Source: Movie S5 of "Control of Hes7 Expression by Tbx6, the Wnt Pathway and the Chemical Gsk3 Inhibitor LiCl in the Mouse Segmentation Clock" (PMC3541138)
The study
The authors examine which factors and signalling pathways, including the Wnt pathway, control Hes7 promoter activity in the presomitic mesoderm, the tissue from which somites form. They use reporter embryos, cell culture assays and chemical treatments of cultured embryos.

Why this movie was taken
It tests a low dose of XAV939, a small molecule that inhibits Wnt signalling by stabilising Axin and increasing beta-catenin degradation. The tail of an E10.5 transgenic mouse embryo, cut up to the second somite, carries a Hes7 promoter luciferase reporter and is cultured with 1 µM XAV939 and luciferin. Single panel, greyscale bioluminescence; brighter means more reporter signal. No structures are labelled and the orientation is not stated. 61 frames; the printed clock runs from 00:00 to 10:00, most likely hours:minutes, so about 10 min per frame. No scale bar.

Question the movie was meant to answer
How does Hes7 promoter reporter signal behave in space and time in the tail in the presence of 1 µM XAV939?

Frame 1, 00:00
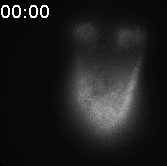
The presomitic mesoderm (PSM) forms two strips of tissue flanking the midline and joined at the tail bud, and its cells carry the segmentation clock. In mouse, Hes7 protein represses its own promoter and is then rapidly degraded, so transcription rises and falls about every 2 to 2.5 hours. Neighbouring cells stay nearly in phase, with anterior cells lagging, so expression sweeps from tail bud toward the anterior, where each cycle helps set a somite boundary. Wnt and FGF activity, highest posteriorly, keep the PSM immature and support Hes7 expression. XAV939 lowers beta-catenin, so this low dose asks whether partial Wnt inhibition weakens the promoter, slows the cycle, or leaves it running.

The reporter is already active at clock 00:00. A U-shaped domain, strongest at its curved end, is probably the tail bud and posterior PSM, with its arms running up both sides; that would put anterior at the open end. There, two weaker paired patches, probably in the anterior PSM near the forming somites, lie beyond a dim zone. This fits an older wave finishing anteriorly while a newer one occupies the posterior, but one frame cannot show movement, and luciferase lingering after transcription could contribute to the patches.

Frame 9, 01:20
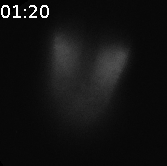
Presomitic mesoderm cells are carrying a Hes7 wave forward. Tail bud cells shut the promoter down first, while cells further up each arm stay active. The posterior signal halves about every 30 minutes until 01:00, then levels off at about a fifth of its starting value, and by 01:20 the reporter is concentrated in two paired domains in the arms. This probably reflects Hes7 repressing its own promoter, with anterior cells lagging in phase, so the activity moves without the cells migrating.

The old anterior patches were nearly gone by about 00:50, as expected of a finished wave. The new domains have not reached the level of those patches, but their front is still advancing, so where this wave will stop cannot yet be judged. The direction of travel supports the open end being anterior. The rapid loss of posterior signal also shows that the reporter turns over fast enough to follow the clock.

The overall dimming could be the normal trough, early Wnt inhibition or recovery from dissection; an untreated tail in the same study also dims over its first hours. Only posterior reactivation would show that the clock is still cycling.

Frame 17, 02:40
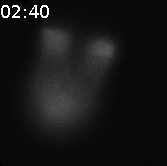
The tail bud has begun a second Hes7 cycle, so the clock still runs under 1 µM XAV939. Posterior cells stay near their trough until about 01:40. The reporter then returns faintly by about 01:50 to 02:00 and rises to a broad domain across the tail bud by 02:40. Probably Hes7 protein has decayed enough to release its promoter, while the remaining Wnt and FGF input is sufficient to drive it. This recovery makes the earlier dimming mainly a cycle trough rather than lasting promoter loss or luciferin depletion.

Meanwhile the previous wave has slowed and narrowed in the anterior PSM. Cells at its rear switch off first, leaving two compact paired bands with a dim zone behind them. Such narrowing is expected where anterior cells oscillate more slowly before segmenting, although no somite boundary is visible here.

The whole explant also shifts, so the bands' exact stopping point is uncertain. The new posterior peak is needed to estimate the period, and an untreated tail to judge any slowing.

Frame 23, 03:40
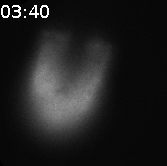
The second Hes7 wave now fills the tail bud and is spreading up both PSM strips, so 1 µM XAV939 leaves substantial promoter activity and phase order intact. The tail bud strengthens first. From about 03:00 to 03:10 cells in the arms join in, restoring the U around a dim midline. By 03:40 one arm is at least as active as the curved end, as expected if anterior cells lag in phase. Meanwhile the previous wave's paired bands fade largely in place, and by 03:30 to 03:40 they are barely distinct, probably as their cells leave the oscillating state.

The tail bud has risen without a break since its trough near 01:20 to 01:30, but its relative gain has slowed from about 15% to 8% per frame. Output of the whole tail has also climbed about 2.5-fold since 01:20. Part of this rise is therefore a general recovery that adds to the cycle, and an untreated tail in the same study recovers in a similar way. Such a rising background can hide a posterior peak or trough, so the long posterior rise cannot be read as a slowed clock.

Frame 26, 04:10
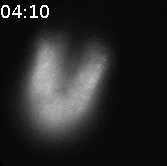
Cells progressively further forward in both PSM strips are switching on Hes7, so the second wave is travelling toward the anterior with its phase order kept. Between 03:40 and 04:10 the reporter strengthens in both arms and its leading edge advances steadily toward the open end, turning the U into two long active strips. The arm that looked weaker at 03:40 has largely caught up. The tail's long axis has turned by about 20 degrees since the start; compared at equal distance along that axis, the two sides rise within about 10 to 20 minutes of each other, so they remain coupled to nearly the same phase.

The tail bud also keeps rising, by about a quarter, but gains less than the arms and is now slightly weaker than they are. Its relative rate of rise is the slowest since the trough, which fits cells late in one cycle, with Hes7 protein beginning to balance promoter drive, but no decline is visible. Because output of the whole tail is still climbing, a shallow trough could be masked here, and the period cannot yet be judged from the tail bud alone. The previous wave's bands are now only faint remnants ahead of the new front.

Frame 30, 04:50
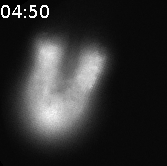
The tail bud has probably launched a third Hes7 cycle while the second wave moves into the anterior PSM. Tail bud cells never dip: their signal climbs throughout, slowest at about 04:00 to 04:10, then faster through 04:30 and 04:40 to become the strongest site by 04:50. Over the same time the second wave concentrates into paired domains toward the open end of the PSM. Cells at its rear stop rising or dim slightly, most clearly midway along one arm, leaving a weaker zone between the two active regions. Two such regions suggest successive cycles, though a prolonged second posterior rise remains possible.

The anterior PSM gives a cleaner measure of timing: the first wave peaked there at about 02:00 and the second at about 04:50, roughly 2.8 hours apart. The posterior trough near 01:30 and the slow point near 04:05 are about 2.6 hours apart. An untreated tail from the same study cycles about every 3 hours in culture, so nothing here suggests slowing by 1 µM XAV939. The posterior trough is only a shoulder, perhaps because general recovery, residual luciferase or incomplete repression keeps signal up; the untreated tail's trough at the same stage is also shallow. Promoter output is clearly not collapsing.

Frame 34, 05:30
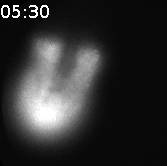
Tail bud cells are driving the third Hes7 cycle hard while the second wave finishes in the anterior PSM, so two phases of the clock now coexist along the axis. The tail bud reporter clips the display at its centre from about 05:00, but its unclipped posterior margin rises until about 05:10 and then gains little, so the cells are approaching their peak. The active domain broadens, spreading forward into the base of one arm by 05:30. The other arm's base looks weaker mainly because the tail lies obliquely; at equal distance along its axis the two sides are nearly in phase.

Meanwhile cells at the rear of the second wave switch off progressively, and the paired domains shorten and dim into compact anterior patches. This repeats the narrowing of the first wave, probably as Hes7 repression spreads through slower anterior cells. The deepening dim zone between the regions favours a true third cycle over a prolonged second rise.

Such strong posterior output shows that 1 µM XAV939 leaves enough input to drive the promoter, although partial Wnt inhibition could be offset by FGF signalling.

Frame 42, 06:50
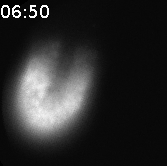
The third Hes7 wave is leaving the tail bud and travelling up both PSM strips, confirming a true third cycle. Tail bud cells clip the display at their centre, but their unclipped posterior margin peaks at about 05:40 to 05:50. They then dim while cells further forward switch on, probably as Hes7 repression begins posteriorly and anterior cells follow with a lag. One arm appears to fill first from about 06:00, but the tail's axis now lies about 25 degrees from its starting direction. At equal distances along that axis both sides peak together, at about 06:30 nearer the tail bud and 06:50 midway, so left and right PSM stay in phase as the U is restored.

The second wave's anterior patches fade almost in place and are only faint remnants by 06:50, consistent with their cells leaving the oscillating state. The overall pattern now resembles 04:10, about 2.7 hours earlier. Troughs midway along the arms come near 02:40 and 05:50, about 3 hours apart. An untreated tail in the same study cycles about every 3 hours, and cultured mouse PSM-like tissue about every 2.8 hours [PMC5869006]. Thus 1 µM XAV939 leaves rhythm and propagation intact, with no sign of slowing, though one tail per condition would miss a small change.

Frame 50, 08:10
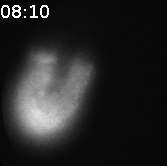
Tail bud cells keep Hes7 reporter activity high, probably entering a fourth cycle, while the third wave reaches the anterior PSM. Both arms' fronts advance until about 07:30, then nearly stop. The arms behind them dim, and by 08:00 to 08:10 one arm has a narrow band at its anterior end, as its rear cells switch off first. The other arm stays more uniform; its anterior end peaks about as early or slightly earlier, so this is a difference in sharpness more than a lag. The band lies behind the second wave's last remnants, consistent with the arrest point retreating as PSM cells mature, although explant movement limits this comparison.

The tail bud stands out from about 07:20 mainly by holding its signal while the arms fade. Its centre levels off at about 07:30 to 07:50, and only its posterior edge gains slightly, by roughly a tenth, which a small backward shift could mimic. Overlap with lingering luciferase could hide a shallow trough. The third wave peaks in the anterior PSM near 07:30, about 2.7 hours after the second, so the rhythm is no slower than the roughly 3 hours of an untreated tail in the same study. That untreated tail, however, dips by about a quarter between its third and fourth posterior peaks, whereas this tail bud only plateaus. 1 µM XAV939 has not silenced the promoter.

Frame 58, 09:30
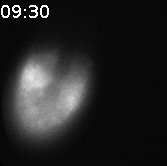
The tail bud is ending a fourth Hes7 cycle and passing its activity to the PSM arms. Tail bud cells begin to dim at about 08:00 and fall faster after 08:30, while cells in both arms start to strengthen at about 08:20 to 08:40. By 09:30 both arms hold strong, compact domains, with weaker tail bud signal behind them. Falling posteriorly while rising anteriorly is best explained by a phase lag rather than uniform promoter loss. One domain appears to lie ahead of the other, but the tail's axis now lies about 30 degrees from its starting direction; measured along it, both domains sit equally far from the tail bud and peak within about 10 minutes of each other. Left and right PSM are therefore in phase, although one side is brighter.

The third wave's anterior bands have faded to remnants. The new domains lie behind them because this wave is still in transit, so they do not yet show where it will stop.

Arm cells partway forward peaked at about 06:40 and again near 09:30, roughly 2.8 hours apart, so the pace has not changed. The fourth posterior peak was weaker than the third, but arm output remains strong under 1 µM XAV939.

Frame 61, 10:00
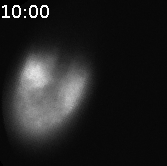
The fourth Hes7 wave is moving into the more anterior PSM while the tail bud stays low, so phase order holds to the end of the recording. On one side, cells at the rear switch off, leaving a compact, bright domain with a dimmer zone behind it. On the other, the domain is longer and weaker and extends forward as its rear peak fades. Because the tail lies obliquely, the two domains are at similar distances from the tail bud; they differ in shape and strength more than in phase.

Tail bud cells dim only slightly and show no clear fifth rise by 10:00. Their decline is slowing, so they are probably near a trough, with Hes7 still repressing its promoter, but the movie ends before reactivation can be tested.

Over 10 hours, 1 µM XAV939 leaves the Hes7 reporter active, with repeated waves about every 2.7 to 2.8 hours on average, no slower than the roughly 3 hours of an untreated tail in the same study. At 5 µM another tail in that study fades without recovering, so the inhibitor can act on this tissue and the effect probably depends on dose. Partial Wnt inhibition therefore does not abolish the clock here. Actual pathway inhibition was not measured in this movie.

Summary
PSM cells run the Hes7 clock: Hes7 is known to repress its own promoter and then decay, and cells lagging anteriorly make activity appear to travel forward. The tail bud (inferred from the U shape) begins active at 00:00 and dims five-fold as the first wave moves up both arms by 01:20. It reactivates near 01:50. The second wave restores the U by 03:40, then concentrates anteriorly as a third cycle rises in the tail bud, with only a slowing of its climb near 04:05 between them (two active regions at 04:50). The third wave peaks posteriorly near 05:45, fills the arms around 06:50 and narrows anteriorly by 08:10, while the tail bud holds a plateau, probably a fourth cycle. That activity passes into compact arm domains by 09:30 to 10:00, leaving the tail bud low. Behind each front, rear cells switch off first, and anterior bands fade nearly in place, probably as cells leave the oscillating state. No somite boundary is visible, so segmentation itself was not observed.

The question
With 1 µM XAV939, the Hes7 reporter keeps cycling and sweeping from tail bud to anterior PSM for 10 hours. The movie answers this descriptive question clearly: 00:00, 03:40 and 04:50 show successive waves, and 08:10 to 10:00 shows tail bud activity giving way to arm activity. Timing is best read in the arms, because the tail bud clips the display and its later troughs are only shoulders. Anterior peaks near 02:00, 04:50 and 07:30 give about 2.7 to 2.8 hours; single intervals elsewhere range from about 2.2 to 3.2 hours as overall output rises and falls. The study's untreated tail cycles about every 3 hours, so there is no sign of slowing, although a casein kinase inhibitor that lowers Wnt target expression lengthened the Hes7 cycle in other mouse explants [PMC2686089]. At 5 µM another tail's signal falls to under a tenth by 04:00 and never returns, which suggests 1 µM lies below the dose that silences the promoter. With one tail per condition and no beta-catenin readout, the movie cannot show how strongly the pathway was inhibited.

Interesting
1. After 05:10 the summed signal of this tail declines smoothly to about 60% by 10:00, and the tail bud plateaus near 07:40 instead of dipping. The untreated tail's summed signal swings by about a quarter each cycle, and its tail bud dips clearly between its third and fourth peaks. Partial Wnt inhibition might spread phases along the axis or flatten the posterior trough, but embryo variation, clipping or lingering luciferase could do the same. Confidence is moderate in the pattern, low in the cause. Several tails per dose with single-cell reporters would test it.

2. Left and right PSM stay in phase. One arm seems to lead, most clearly at 10:00, but the tail's axis turns by about 35 degrees during the recording; at equal distance along it the sides agree mostly within 10 to 20 minutes. Confidence is moderate to high, since the axis is inferred from the reporter itself. Brightfield images of the midline would test it.

3. The active region shortens: the distance from tail bud to anterior bands falls by about a quarter, mostly before 02:30. Output also climbs several-fold between 01:20 and 05:10. The untreated tail shows both a shortening and a climb, so these are probably effects of culture, such as maturation outpacing the supply of new PSM cells and recovery after dissection, rather than of the drug. Confidence is moderate; the explant moves. Tracking somite boundaries and a constitutive luciferase control would separate these.

